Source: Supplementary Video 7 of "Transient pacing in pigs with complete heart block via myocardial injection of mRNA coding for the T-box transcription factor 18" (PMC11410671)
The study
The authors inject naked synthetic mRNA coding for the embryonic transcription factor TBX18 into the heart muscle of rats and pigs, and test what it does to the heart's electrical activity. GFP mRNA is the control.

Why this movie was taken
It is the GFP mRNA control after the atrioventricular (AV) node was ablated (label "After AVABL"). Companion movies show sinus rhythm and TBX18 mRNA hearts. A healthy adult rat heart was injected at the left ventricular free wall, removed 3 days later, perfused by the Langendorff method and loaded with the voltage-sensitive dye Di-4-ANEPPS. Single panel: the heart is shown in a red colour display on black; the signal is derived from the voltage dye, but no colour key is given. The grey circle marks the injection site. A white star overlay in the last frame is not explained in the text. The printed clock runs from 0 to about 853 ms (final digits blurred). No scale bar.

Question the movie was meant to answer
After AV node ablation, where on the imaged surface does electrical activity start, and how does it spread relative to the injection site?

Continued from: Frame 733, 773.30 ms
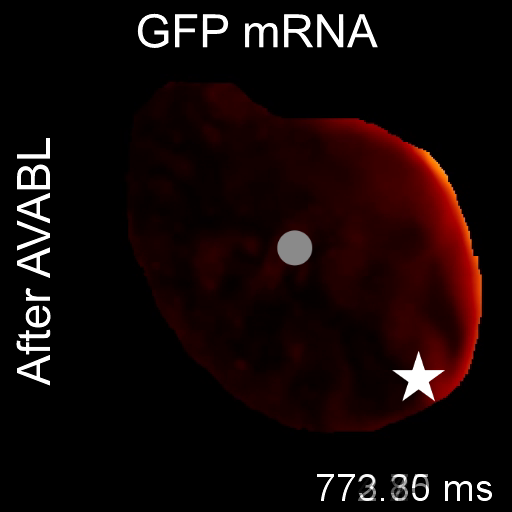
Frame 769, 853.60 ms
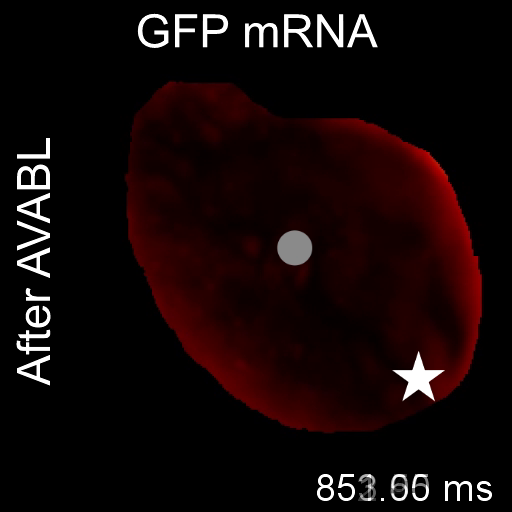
The ventricle remains in electrical diastole as the movie ends, about 233 ms after the second escape beat began. No upstroke or front appears, as expected with the next beat not due for over 300 ms, and the myocytes are probably held at rest by inward-rectifier current.

The slow redistribution seen after the first beat returns. The edge running basally from the star dims steadily, while the opposite flank rises from about 805-810 ms, some 185-190 ms after onset, the same delay as in the first beat. A change locked to the beat in this way favours mechanical relaxation or refilling over baseline drift or atrial beats, though two cycles cannot settle it.

Small spots beside the GFP mRNA site persist faintly without recruiting neighbours. Across both beats, the surface activates first at the star and the injected muscle follows, so this control heart shows no pacemaker activity at the injection site. The true escape source stays hidden; because the surface follows the same route as in the companion sinus-rhythm recording, it is probably upstream, in the AV junction or His bundle.

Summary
With the AV node ablated, the ventricle appears to depend on a slow escape pacemaker. Myocytes wait near rest, probably held there by inward-rectifier current, until an impulse reaches the surface at the starred muscle. In this movie that happens at about 49.5 ms and again at 621.5 ms, an interval of about 572 ms (roughly 105 beats per minute), against about 346 ms in the companion sinus-rhythm recording of what looks like the same heart. Each time the starred wave merges with separately activated margins. The visible ventricle depolarises within about 10 ms, and the last basal corner fires by about 58 and 631 ms. This fits gap-junction conduction helped by Purkinje fibres or fast-activated deeper muscle: in the TBX18 heart after AV node ablation, a single focus takes about twice as long to cover a similar imaged area.

Repolarisation is slower and happens in place. Muscle beside the star and the basal flank are nine-tenths recovered about 80-90 ms after onset, but areas beside the injection mark take about 120-130 ms. Potassium currents outlasting calcium current would produce the decline. Diastole follows, without upstrokes. Reciprocal changes in signal along the margins then begin at the same delay after each beat, so they are probably motion. The movie ends in diastole at 853.6 ms.

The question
On the imaged surface, activity starts at the star, at a margin away from the injection site and probably toward the apex. It advances mainly inward, through a patch just apical to the mark, and reaches the GFP mRNA site about 3 ms after the star. The injected muscle follows in both beats and never initiates one. Frames at 49.50-56.10 ms and 621.50-627.00 ms show this.

The movie clearly answers where surface activation starts and how it spreads in this heart. It only partly answers where the beat originates. The companion sinus rhythm starts at the same site and spreads by almost the same map, so the star is probably a normal exit of the conduction system and the pacemaker lies upstream, in the AV junction or His bundle. The rate agrees with junctional escape in other rats with AV block, 113 ± 37 beats per minute (PMC6502940). Atrial activity is not shown, so complete block cannot be confirmed here. The movie shows two beats from one heart, without a colour key.

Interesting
1. The surface sequence after AV node ablation closely matches sinus rhythm, including early activation of two margins ahead of the main front. In mice, too, sinus beats usually reach the left ventricular epicardium first near the apex (PMC7957598). I am fairly sure of the match, moderately sure that it means a junctional or His source. A His-bundle electrogram with a simultaneous atrial recording would test it.

2. Recovery does not follow activation order: the late-activated basal flank becomes as recovered as muscle beside the star. Regional differences in potassium current could shorten its action potentials. My confidence is moderate, because contraction could distort the signal. Ratiometric mapping with motion suppressed by blebbistatin, then microelectrodes or patch clamp of regional myocytes, would test it.

3. A streak, a patch and an area on the star side of the injection mark recover some 30-50 ms later than muscle beside the star, in both beats. Mild injection injury, an effect of the mRNA, normal fibre structure or motion could explain this. In the companion sinus-rhythm recording a late streak runs from the other side of the mark, which weakens a fixed local cause. My confidence in any one cause is low. Uninjected and vehicle-injected hearts, mapped with motion suppressed and followed by histology of the site, would separate these.

